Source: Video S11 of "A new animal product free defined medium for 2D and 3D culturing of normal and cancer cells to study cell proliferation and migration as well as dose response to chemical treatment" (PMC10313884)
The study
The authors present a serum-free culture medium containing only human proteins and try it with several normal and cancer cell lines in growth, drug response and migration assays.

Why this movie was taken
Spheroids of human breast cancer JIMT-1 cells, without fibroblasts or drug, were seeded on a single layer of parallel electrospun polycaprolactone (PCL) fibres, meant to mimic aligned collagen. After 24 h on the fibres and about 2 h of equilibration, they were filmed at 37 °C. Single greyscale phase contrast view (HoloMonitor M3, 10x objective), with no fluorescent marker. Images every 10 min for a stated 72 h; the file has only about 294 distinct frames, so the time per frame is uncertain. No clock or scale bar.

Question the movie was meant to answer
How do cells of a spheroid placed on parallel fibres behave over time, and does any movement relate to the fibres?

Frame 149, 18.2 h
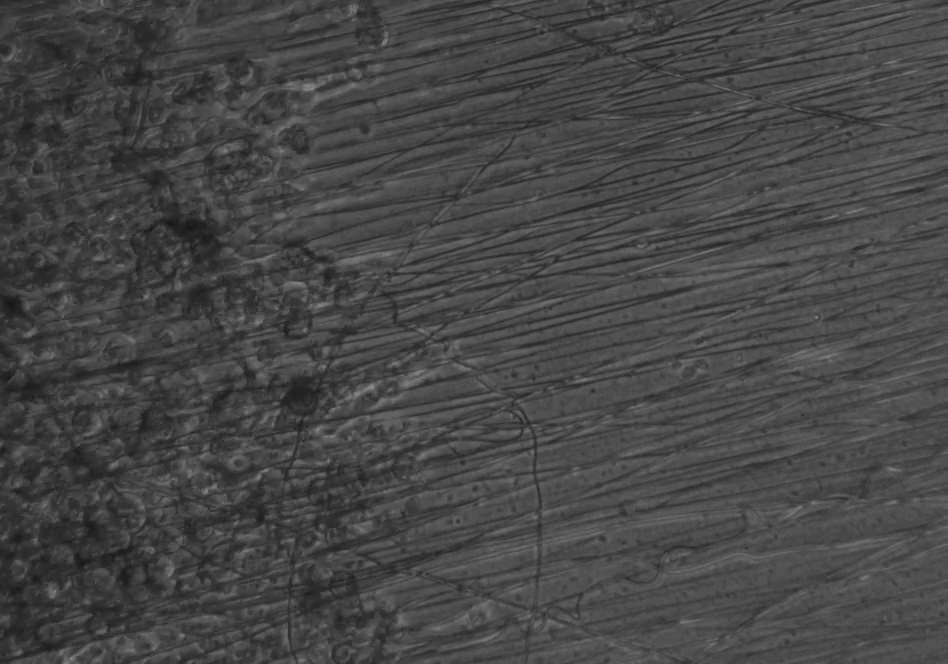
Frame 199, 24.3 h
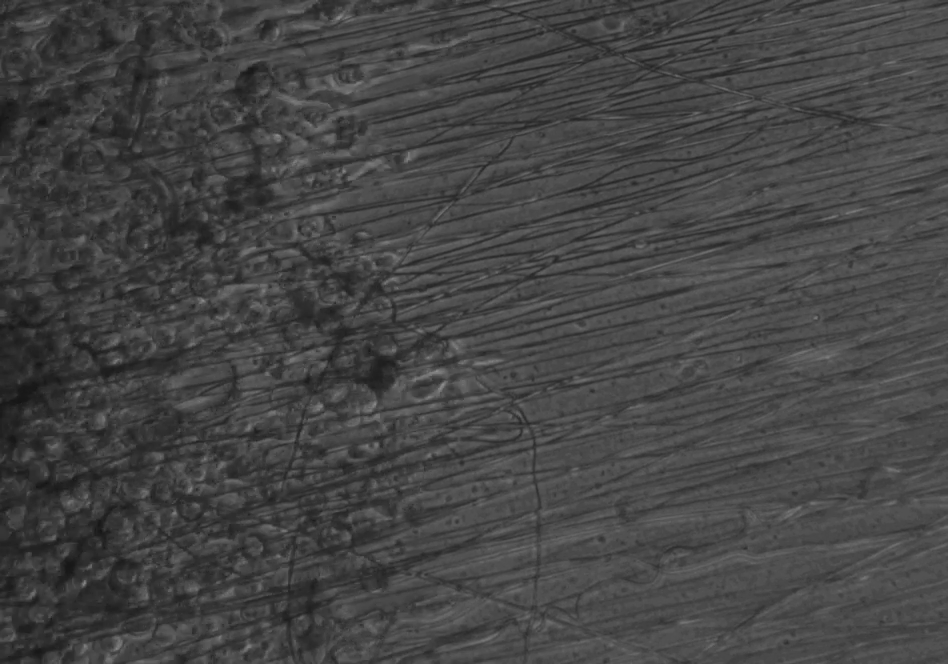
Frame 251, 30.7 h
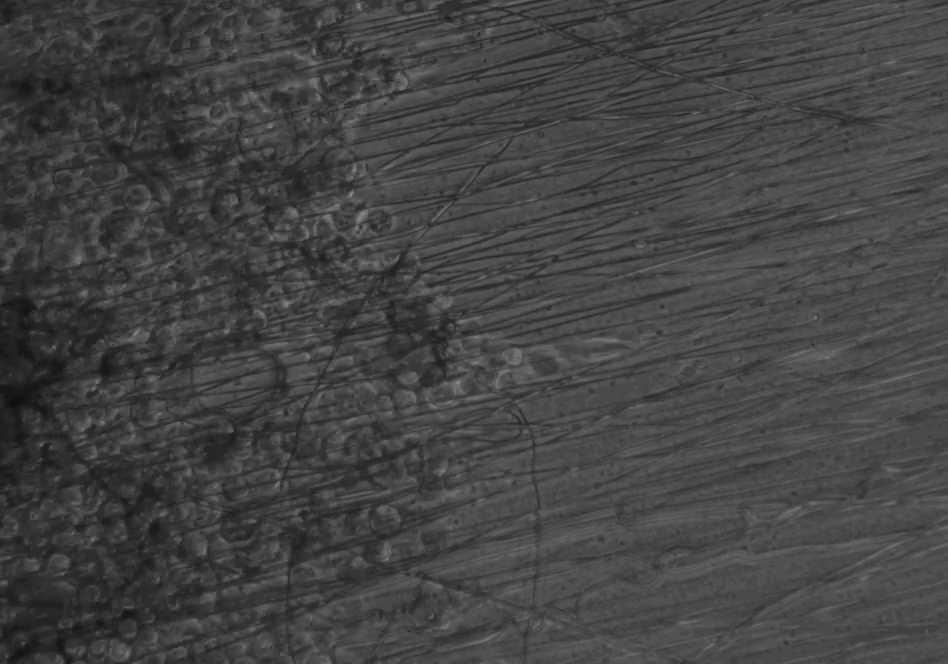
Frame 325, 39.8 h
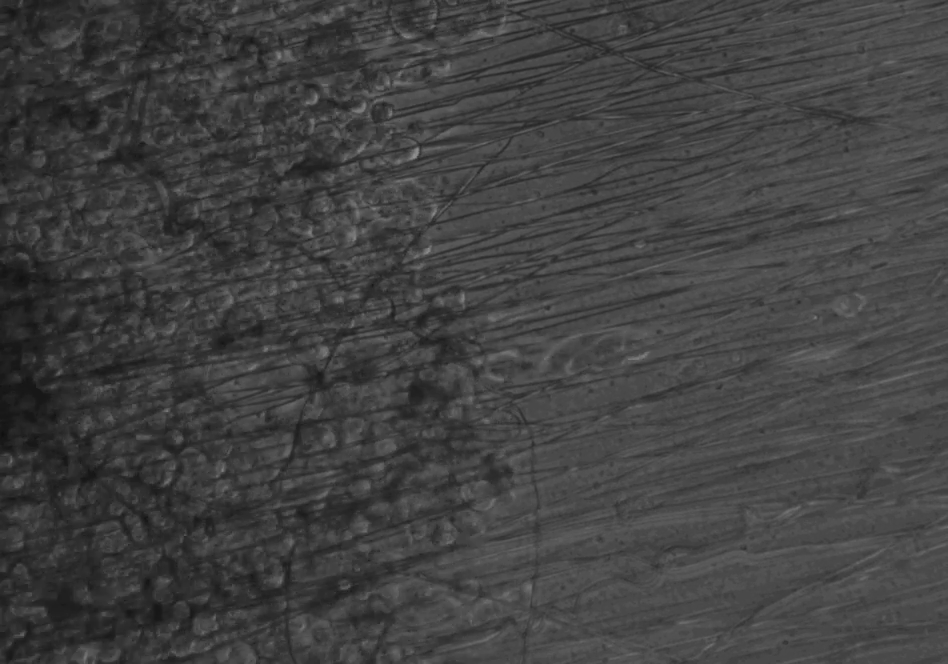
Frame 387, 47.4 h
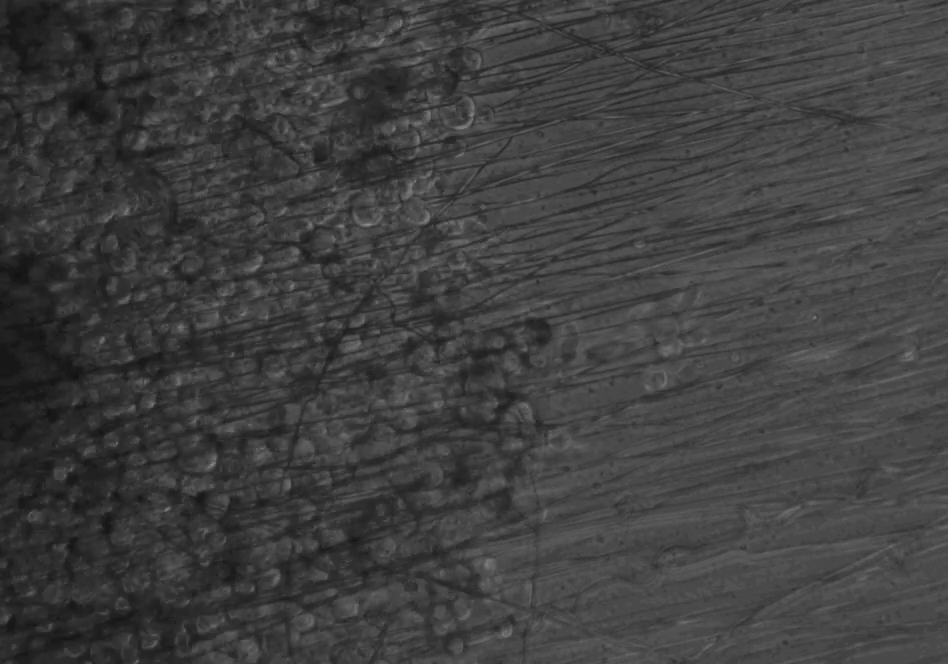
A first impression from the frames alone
A large clearing keeps a smooth, round rim on a strongly directional substrate, then loses the rim and flattens along the fibres. Seen: from about 24 h to 37 h an area several cells wide shows bare, sharp fibres inside a smooth dark rim. It widens, and it is closer to round (28.8, 30.7, 34.9, 37.0 h) than the fibre-parallel cells at the margin, with a more drawn-out shape at 32.8 h. At 39.1-39.8 h the rim breaks up and the area becomes angular and fibre-parallel, and it is hard to find after about 43 h. Inference: a round outline across parallel fibres suggests that the rim is set by pressure or line tension, not by contact guidance. Two readings fit: a fluid-filled dome (hemicyst) under a cell sheet, which would need sealed junctions and ion transport, or a true hole with a contractile actomyosin edge. Established knowledge: epithelial layers can form fluid domes, and tissue gaps can carry actomyosin cables. Either would mean that part of this colony behaves as a coherent epithelium while its margin sheds cells.

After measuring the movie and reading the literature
Round clear area rides a shuttling cell lane
In one cancer cell colony on parallel fibres, a single smooth-rimmed clear area roughly doubled in length while sliding back and forth along the fibres together with the cells in line with it, then was overrun by cells; whether it is a fluid-filled cell or cyst, a dome or a hole cannot be told from this movie.

What cannot be tested comes first. No height, membrane or fluid information exists in this movie, so the nature of the clearing and the force behind its round rim are inferred. The case is one clearing in one colony; no second movie of these cells on fibres exists, and 0 of 5 other movies opened show the same thing.

The observation stands. From about frame 153 to 324 a smooth dark rim encloses sharp fibres. Bare fibres shift by less than 1 px and no focus jump falls in the window. The interior changes far less than almost any colony patch, though 2-6 times more than bare substrate. Length along the fibres grows from about 55-60 px to about 110 px; usable outlines are near-round with a modest stretch along the fibres. Cells enter from the upper side at about frame 310 and it is gone by about 330.

Still frames hid its motion. Both rims swing together by tens of pixels and reverse several times over fixed fibre marks, with rim velocities correlated at 0.87, above all circular-shift controls. I first read this as a self-contained moving body. A further test went against that: tissue in line with the clearing moves with it, at r 0.85 falling to 0.60 between 45 and 120 px on the colony side and at 0.66 at 45 px on the margin side, while cells 75 px above or below do not follow above chance. So the clearing rides in a lane of cells that shuttles along the fibres. Such a lane could carry a hole, a dome or a closed body.

The reader's two readings therefore stay open, at about 28% (hole) and 25% (dome). A third, which the reader did not list, is a closed thin-walled fluid-filled cell or cyst, about 40%. Its main support is one body in S5, the same cell line on flat plastic: a thick crescent, a thin wall and an enlarging empty interior, about four cell diameters across. Against it, no crescent is resolved in S11, and the nearest opened paper on giant vacuoles in mammary cells found them only in detached, actin-disrupted cells, not adherent ones. The reader's inference that the colony behaves as a coherent epithelium is not shown; a moving lane needs only local coupling, and the authors call these spheroids loose.

The paper reports back-and-forth movement in general, but I found no clearing, ring or vacuole in the passages searched; Figs 5 and 6 and the graphical abstract do not show it. Domes, holes and giant vacuoles are known. What remains is a modest, single case.

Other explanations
1. Open hole in the moving lane, rim held by line tension (reader's second reading), about 28%. For: fibres look bare; co-moving in-line cells would carry a hole too; interior brightness 66-70 lies between colony 59-62 and bare substrate 74-75; cells finally cover it. Against: it widened for most of its life, and its interior is 2-6 times less steady than bare substrate.
2. Fluid dome under a cell sheet (reader's first reading), about 25%. For: round, enlarging; a thin, out-of-focus roof would fit the small interior change; a dome could travel with a sliding sheet. Against: JIMT-1 cells look loose in S4/S5/S7 and the authors call the spheroids irregular and loose.
3. Passive gap between cells, bubble or debris, about 7%. Against: long-lived smooth rim, undistorted fibres, reversing travel.
4. Drift, focus or repeated frames: excluded within the window.

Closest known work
PMC11542918 (opened, passages), nearest opened paper for the closed-body reading: mammary MCF-10A and HMEpic cells form one giant vacuole by a macropinocytosis-like route. Same: a giant single vacuole in mammary cells. Differs, and counts against a shared mechanism: needed actin disruption plus detachment; adherent cells did not form it, and re-attachment broke it up.
PMC10690596 (opened, passages): epithelial domes with a fluid lumen on micropatterned glass. Same: round lumen. Differs: base fixed by the pattern.
Abstracts only, not opened: PMC7563411 (entotic vacuole with crescent nucleus, resembles the S5 ring); PMC13469578 (spontaneous holes in MDCK layers from collective motion) and PMC4510701 (gap closure by crawling and cable).
Left as new: one round clear area that keeps its rim while being shuttled along aligned fibres in a colony of these cells. JIMT-1 searches returned no such report; this is weak evidence.

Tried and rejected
Single self-moving cell as the main claim: lowered after checks. First left-rim track jumped to the outer rim line after about frame 244 and gave false widths of 140-166 px; replaced. Four ellipse fits rejected, one doubted. The wide-strip neighbour estimate in a check mixed in fixed fibres and distant tissue (r 0.29-0.56 at +70 to +150 px, up to 0.25 at -50 to -110 px); local windows replace it. The nearest in-line windows, 21-69 px outside the rim, may include some rim wall. No repeated frames found, so '294 distinct frames' was not reproduced. A less round quiet patch in S11 near frame 540 was not followed up. S9 could not be opened (limit).

